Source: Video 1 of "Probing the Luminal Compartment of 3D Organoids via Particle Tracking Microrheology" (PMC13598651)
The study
The authors describe a protocol for probing the mucus inside intact human gastric organoids, grown from adult stem cells in Matrigel. They microinject fluorescent polystyrene microspheres into the lumen, film them at high speed and track each one.

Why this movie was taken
It is an example of the live recordings used for tracking. Green is the fluorescent microspheres (yellow-green, 1 µm diameter); the grey background appears to be a transmitted-light image, and the dark objects in it are not identified by the paper. It is a single panel. The protocol images organoids about 24 h after injection or later, on a confocal microscope at 37 °C (20× objective, 4× zoom), as 30-s videos at 26 frames per second. The printed clock runs from 0:00:00 to 0:01:00, probably 1 min, which does not match the stated 30 s. The exact time after injection and any treatment are not given for this movie. Scale bar 10 µm.

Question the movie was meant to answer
How, if at all, do individual microspheres move within the organoid lumen over the recording, and do they all behave alike?

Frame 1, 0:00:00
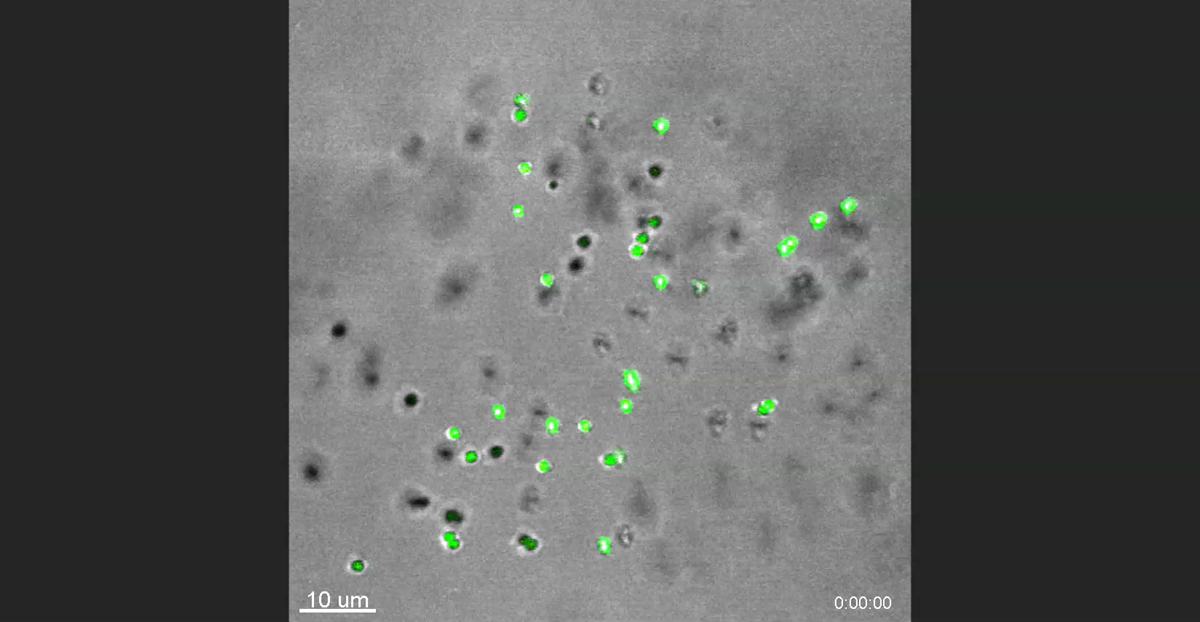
The gastric organoid is a closed epithelial sac grown from adult stem cells, with its apical surfaces facing a central lumen. In gastric epithelium generally, mucous cells release tightly packed mucins (MUC5AC from surface-type cells, MUC6 from gland-type cells) that hydrate and swell into a polymer gel. With no outlet from the sac, secreted mucus and shed cell material can accumulate inside. The injected 1 µm microspheres are passive probes: heat jostles them, and the surrounding mucus sets how far they wander. Watery fluid would let them diffuse freely, whereas a gel with pores smaller than the bead, or one that binds it, would hold each to a small jiggle. Any shared drift would instead point to flow or movement of the whole organoid.

At the start, the lumen holds roughly thirty fluorescent microspheres, dispersed as singles with some touching pairs or small clusters, so injected beads have spread through the contents rather than remaining one clump. No epithelial wall is recognisable, so the field probably lies within the lumen. The dark bodies, sharp or blurred, lie at several depths; some carry faint fluorescence and are probably microspheres off the focal plane, while irregular ones could be cell debris or condensed mucus. One frame cannot yet distinguish trapped from mobile beads.

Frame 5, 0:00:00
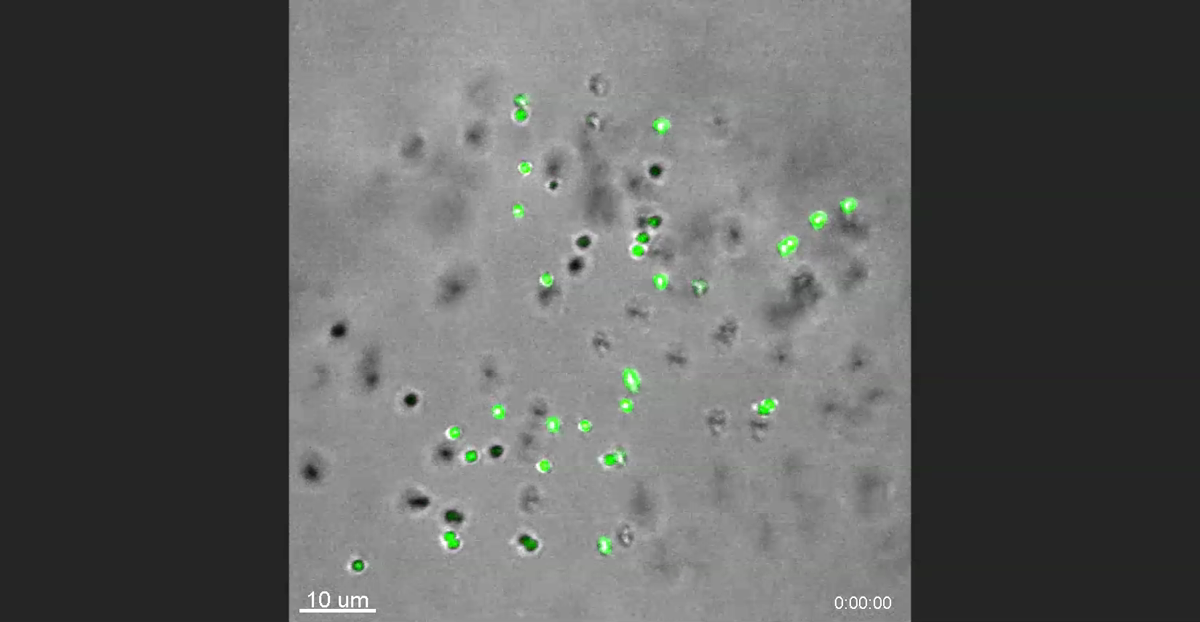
The luminal contents hold their arrangement over this interval, which is under a second because the clock has not advanced. Single microspheres, touching pairs and the dark bodies at other depths all keep their places relative to one another. Any shift is a small fraction of a bead diameter, no larger than frame-to-frame noise, and there is no shared drift that would suggest flow or movement of the organoid.

In water at 37 °C, a free 1 µm bead would typically wander about half a micrometre in a tenth of a second. If these frames are a few camera exposures apart, as 26 frames per second implies, such steps should be just visible across so many beads. Their absence hints at a medium stiffer or more viscous than water, probably mucus. The interval is too short and uncertain to separate elastic caging from slow viscous diffusion, or to show whether all beads behave alike.

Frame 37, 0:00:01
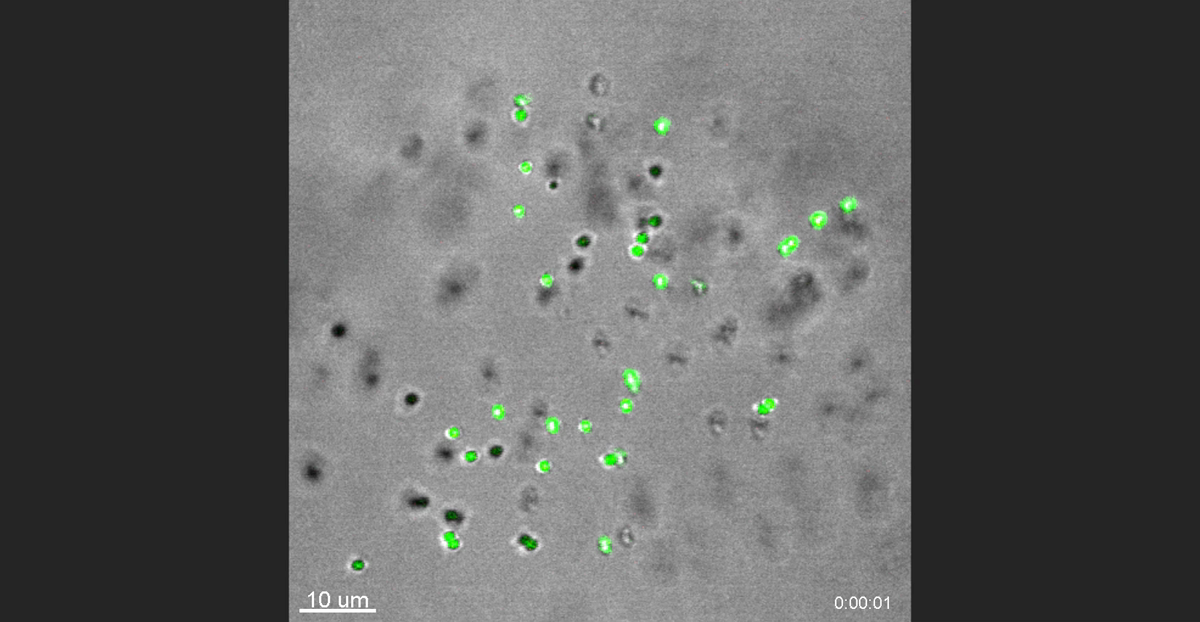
The luminal contents are holding the microspheres nearly in place, now for about a second. Singles, touching pairs and the dark bodies at other depths keep their positions to within a fraction of a bead diameter, with no shared drift to suggest flow. Small changes in bead outline and brightness are no larger than the flicker between frames.

This strengthens the earlier hint: in water at 37 °C, a free 1 µm bead would typically wander about 1.5 µm in a second, and well over half a micrometre even if the clock runs twice too fast. The medium therefore resists motion far more than water does, probably because a mucin network is finer than the beads or sticks to them. Attachment to one surface fits less well, since bodies at different depths are held alike. No bead yet stands out as mobile, but very slow viscous creep could still look like elastic caging, and only longer times will separate them.

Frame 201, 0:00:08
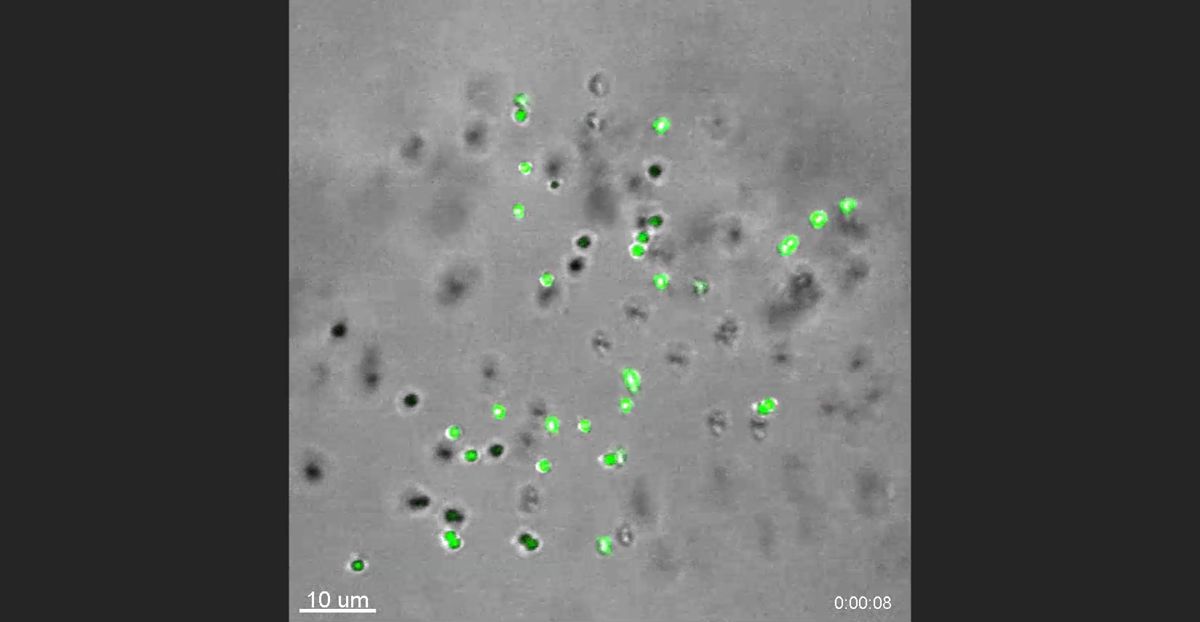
The luminal contents still hold the microspheres in place about seven seconds later by the clock. Singles, pairs and the dark bodies keep their positions to within roughly 0.2 µm, without accumulating steps or shared drift. In water at 37 °C, a free 1 µm bead would typically wander about 4 µm in this time, or 3 µm if the clock runs twice too fast. Simple diffusion would therefore need to be at least a hundredfold slower than in water.

Touching pairs also keep their orientation, although a free pair in water would turn noticeably within a second or two. No bead clearly enters or leaves focus, so movement in depth seems restrained too.

Displacement that stays this small as time lengthens favours elastic caging, probably by a mucin gel that is finer than the beads or sticks to them; an extremely viscous fluid remains possible. All trackable beads appear similarly confined, but differences in their jiggle below this resolution would need tracking.

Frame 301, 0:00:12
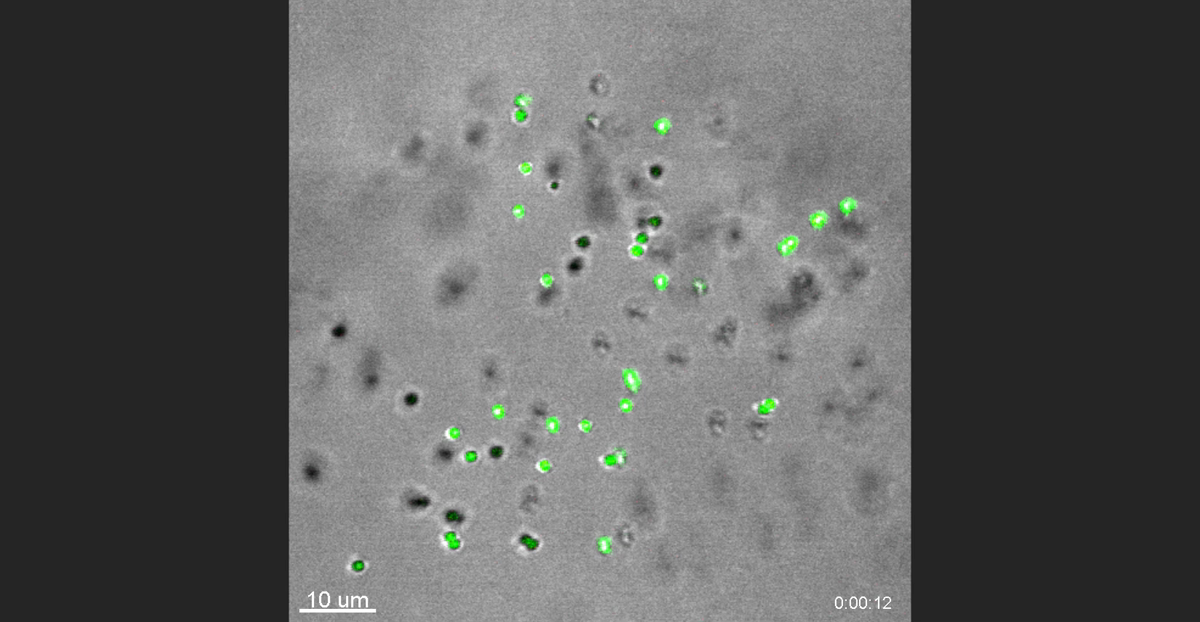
The luminal contents did not visibly change over these four seconds. Each microsphere stays within about 0.2–0.3 µm of its earlier place, and the small offsets differ from bead to bead and do not build up, so they amount to local jitter or measurement noise. The touching pairs keep their orientation, and the dark bodies stay at the same apparent depth.

In water at 37 °C, a free bead would typically have wandered about 3 µm in this time and more than 5 µm since the start. The lack of accumulating displacement further supports elastic caging, probably by a mucin mesh too tight or too sticky for 1 µm beads, though a very viscous fluid could still creep unseen. The absence of shared drift means that neither flow nor contraction of the epithelial wall is detectably deforming this region. No bead behaves as a mobile exception, so any local variation in the gel remains below what is visible here.

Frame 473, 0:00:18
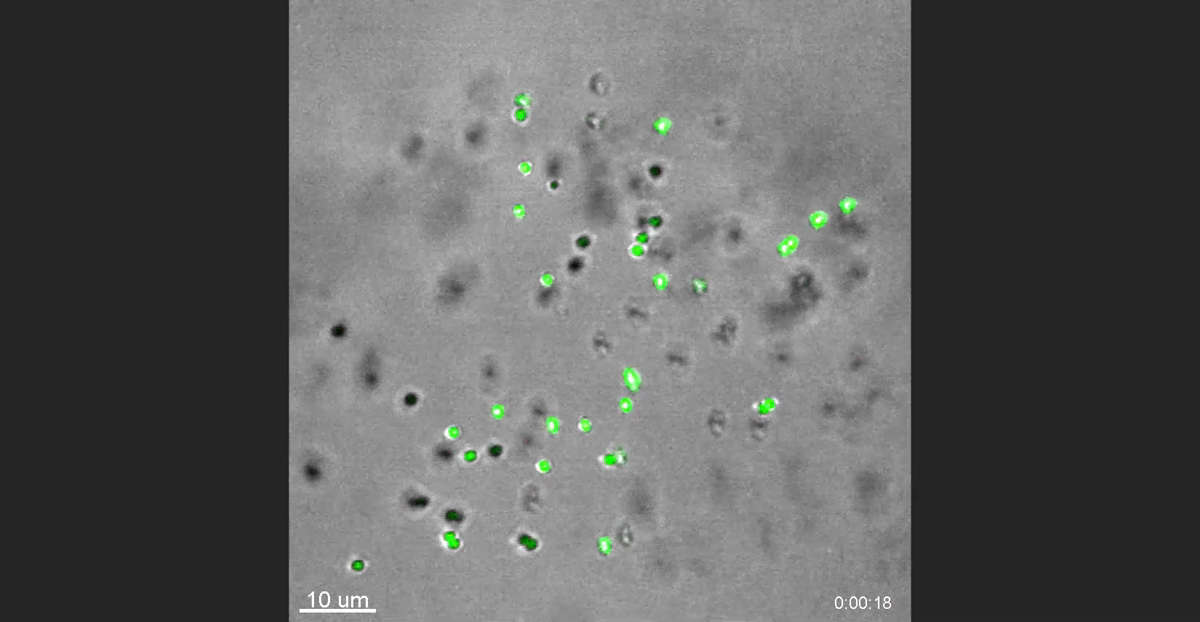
The luminal contents keep holding the microspheres over these six seconds, so the confinement now spans about 18 s by the clock. Singles stay within about 0.2 µm of their places and touching pairs keep their orientation, whereas a free bead in water at 37 °C would typically have wandered about 7 µm since the start, or 5 µm if the clock runs twice too fast. Microspheres and dark bodies may share an offset of only about 0.03–0.04 µm, too small to call flow or wall movement; slight stage drift would look the same. Small brightness changes in a few faint beads resemble flicker rather than clear movement in depth.

The unchanged scatter further favours elastic caging, probably by mucins. These frames do not identify the gel: Matrigel could also trap 1 µm beads, so placing them in luminal mucus rests on the injection protocol. No bead breaks from the common behaviour.

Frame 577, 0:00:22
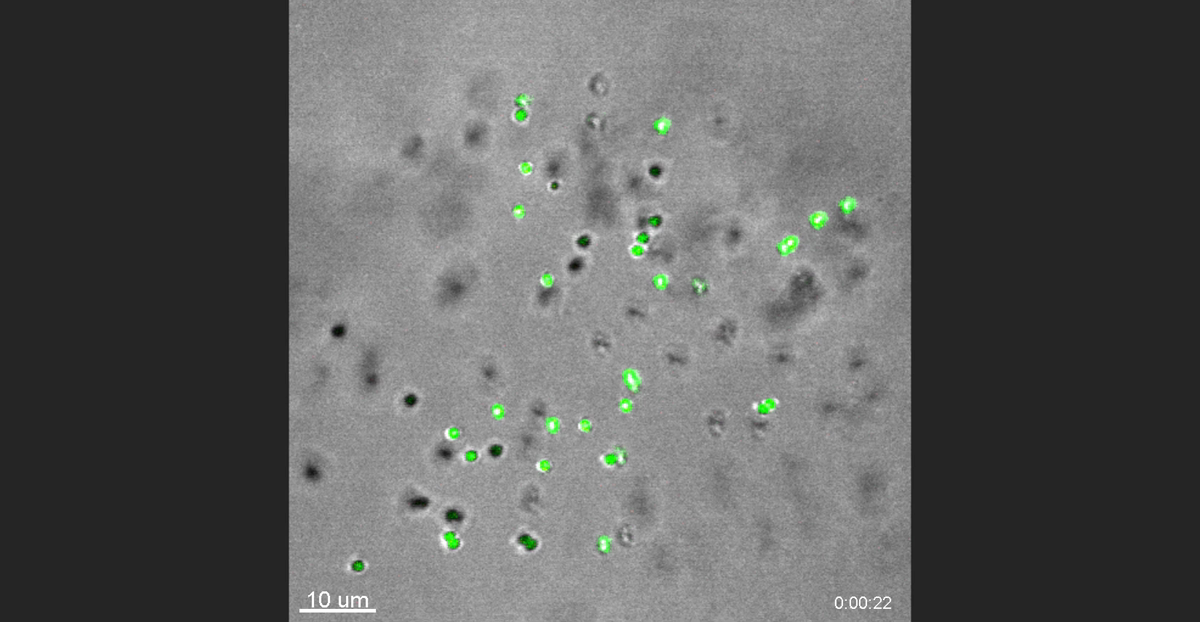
The luminal contents did not visibly change over these four seconds. The microspheres stay within roughly 0.2 µm of their places, touching pairs keep their orientation, and the possible shared offset noted earlier has not grown into a clear drift, so there is still no sign of flow or wall movement. A few beads and dark bodies look fainter or brighter, but this comes and goes with the image noise and does not show them moving in depth.

In water at 37 °C, a free bead would typically have wandered about 3 µm in this interval and 7–8 µm since the start. Scatter that stays flat over about 22 s by the clock continues to favour elastic caging, probably by mucins. Because the beads sit in many separate places, the confining material seems to extend across this region rather than forming one stiff patch. No bead stands out as freely mobile, though this does not show that their cages are equally stiff.

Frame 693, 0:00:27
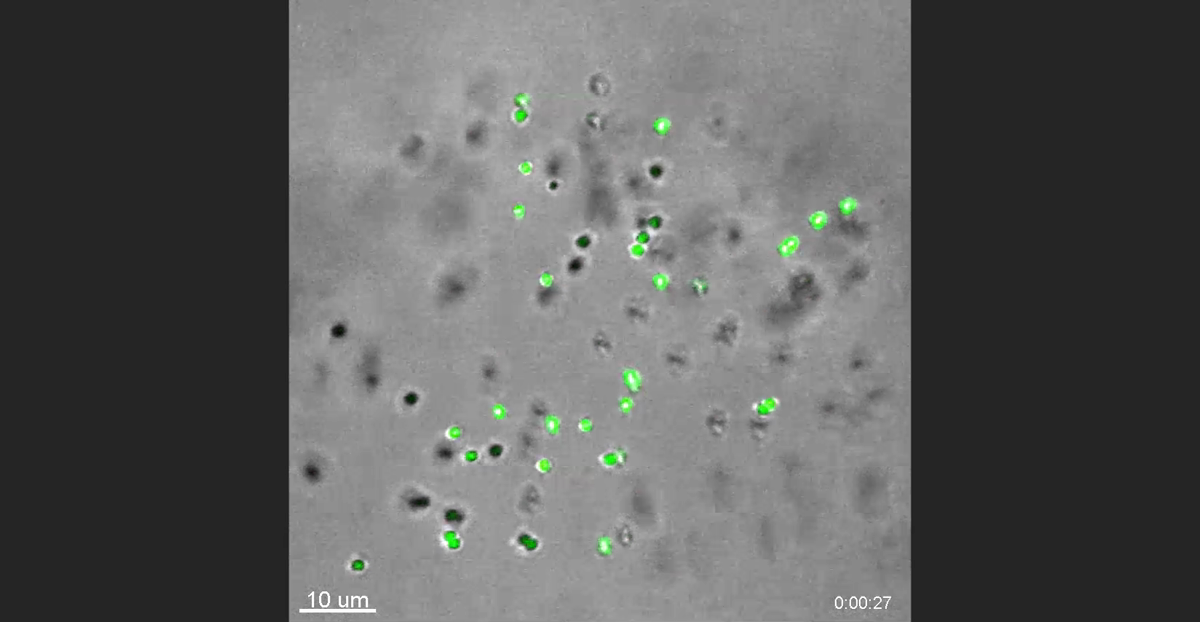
The luminal contents did not visibly change over these five seconds. The microspheres remain within about 0.2 µm of their places, with a typical scatter of only about 0.04 µm along each axis; the touching pairs keep their orientation, and the small offsets do not accumulate or share a direction.

Over about 27 s by the clock, simple diffusion would have to be at least several hundredfold slower than in water to fit this, which makes elastic caging, probably by mucins, still more likely than a viscous fluid. The scatter also sets a floor on the stiffness of the cages: if thermal jostling alone drives the beads, an elastic modulus of about 0.3 Pa would give this spread, and the true value is higher to the extent that measurement noise contributes. That is still very soft. In human cervicovaginal mucus, another mucin gel, non-adhesive beads of 1 µm likewise felt an effective elastic modulus of about 0.4 Pa at the lowest frequency probed (PMC2627937). All trackable beads look alike at this resolution, but their cages could still differ above that floor.

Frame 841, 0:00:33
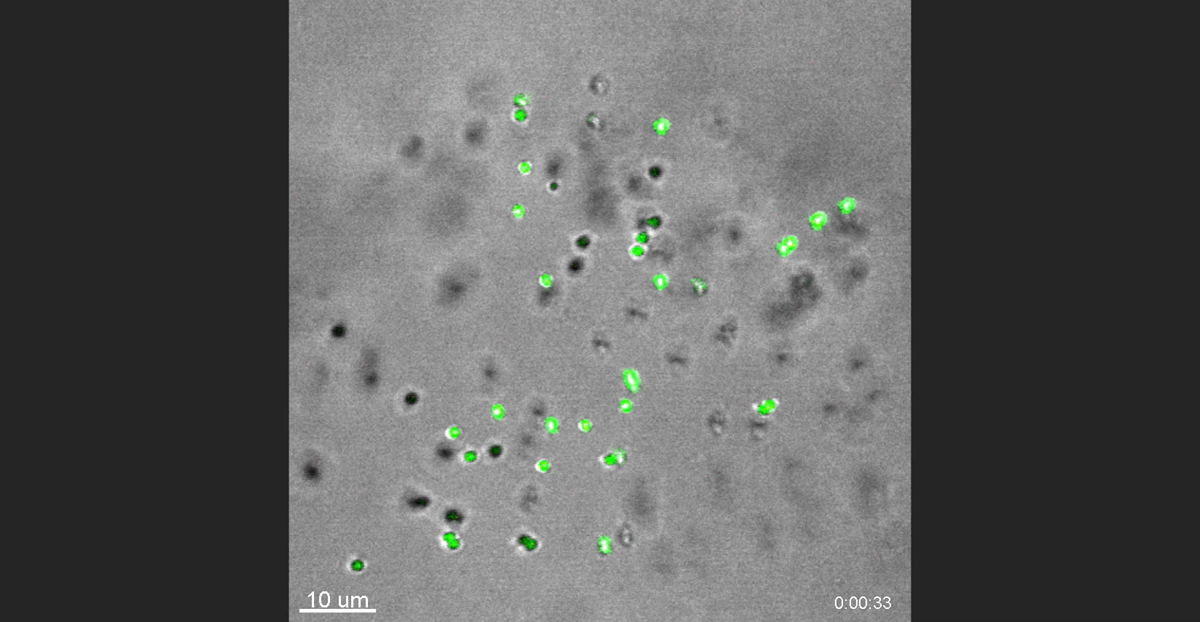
The luminal contents did not visibly change over these six seconds. The microspheres stay within about 0.2 µm of their places and the touching pairs keep their orientation, whereas a free bead in water at 37 °C would typically have wandered about 4 µm. The beads as a group are offset by no more than about 0.03 µm, and the dark bodies at other depths do not shift with them, so there is no sign of flow or wall movement. The dark bodies also keep their contrast, which argues against movement in depth.

No bead has visibly hopped to a new resting place in about 33 s by the clock. If a mucin network forms the cages, it probably rearranges little on this timescale. In mucus generally, disulphide-linked mucin chains and their entanglements can give such persistence, but beads stuck to the mesh would look the same. All trackable beads still behave alike at this resolution.

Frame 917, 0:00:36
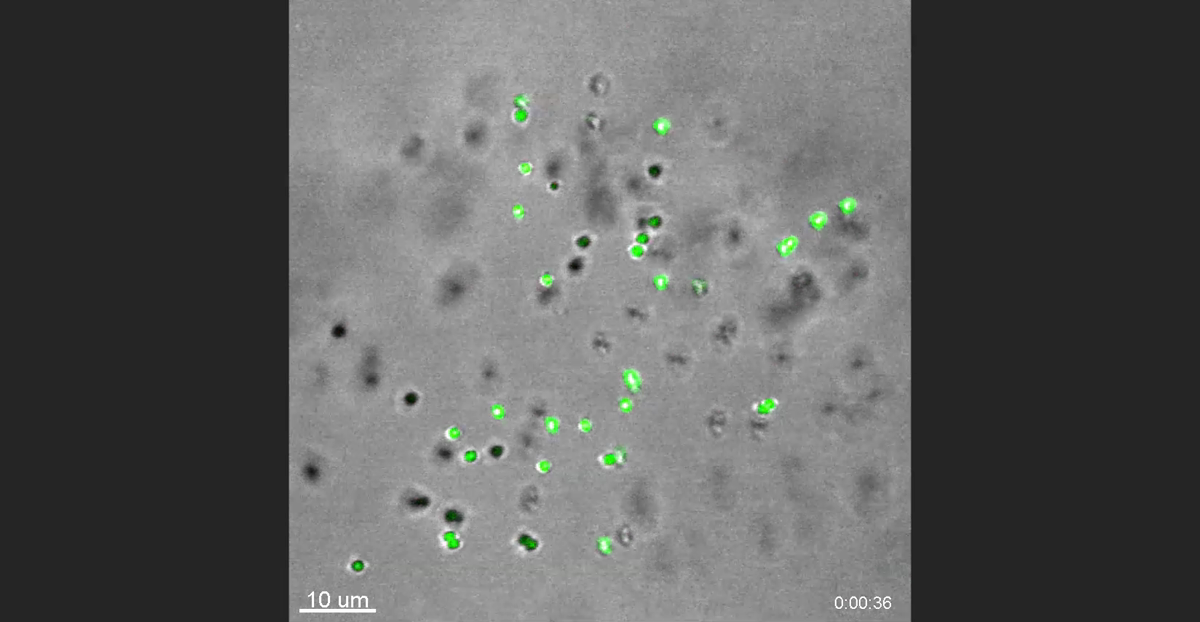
The luminal contents did not visibly change over these three seconds. The microspheres stay within about 0.2 µm of their places, small offsets differ in direction and do not build up, and touching pairs keep their orientation. A free bead in water at 37 °C would typically have wandered nearly 3 µm. The dark bodies keep their contrast, so nothing suggests movement in depth.

About 36 s by the clock without a visible hop continues to favour elastic caging, probably by mucins, but the confinement has two possible causes that this movie cannot separate. The mesh may be finer than 1 µm, or the polystyrene surface may stick to the hydrophobic stretches known in mucins. In human cervicovaginal mucus, even non-adhesive 1 µm beads are held while those of 500 nm and smaller move freely (PMC2627937), so stickiness is not required. Smaller beads, or beads with a non-adhesive coating, would be needed to tell these apart here. No bead departs from the common behaviour at this resolution.

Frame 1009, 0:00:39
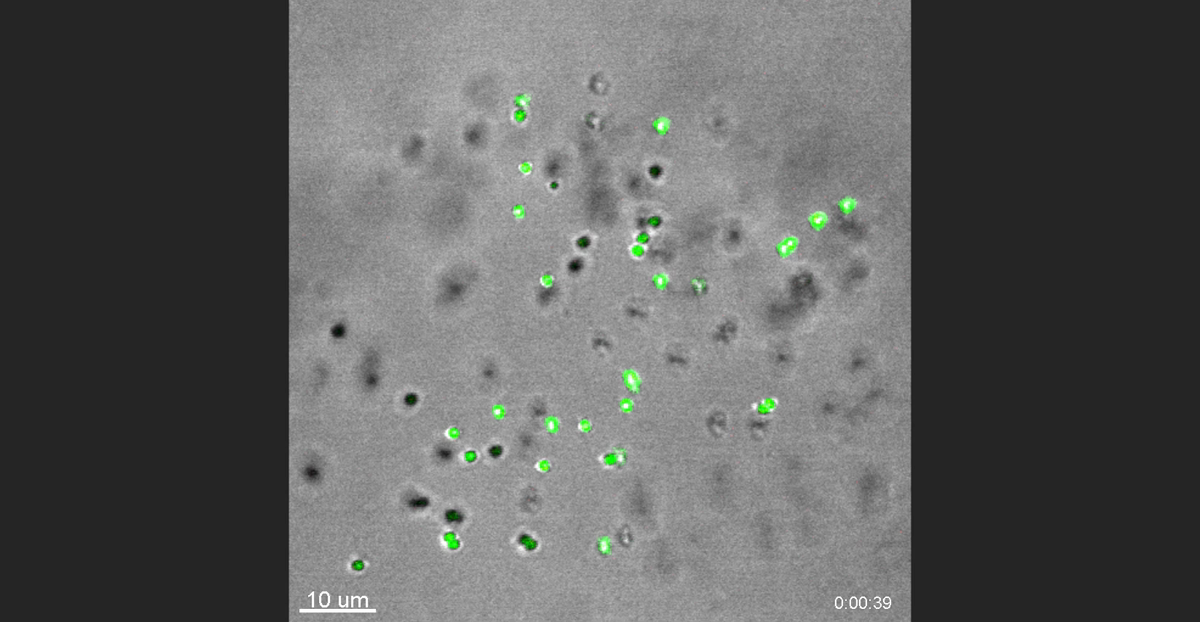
The luminal contents did not visibly change over these three seconds. The microspheres stay within about 0.2 µm of their places, touching pairs keep their orientation, and no bead hops or drifts away. The dark bodies keep their contrast, so nothing suggests movement in depth.

The spacing between distant beads also tests whether the gel itself is deforming. Beads about 80 µm apart keep their separation to within about 0.1 µm, so any stretch or swelling along the line between them over this interval is below roughly 0.15%. Mucin secretion or fluid transport by the epithelium may well continue, but neither visibly swells or stirs this region. Gastric epithelium generally lacks motile cilia, so little active stirring would be expected, leaving mainly thermal jostling within cages, probably of mucin. All trackable beads still behave alike at this resolution.

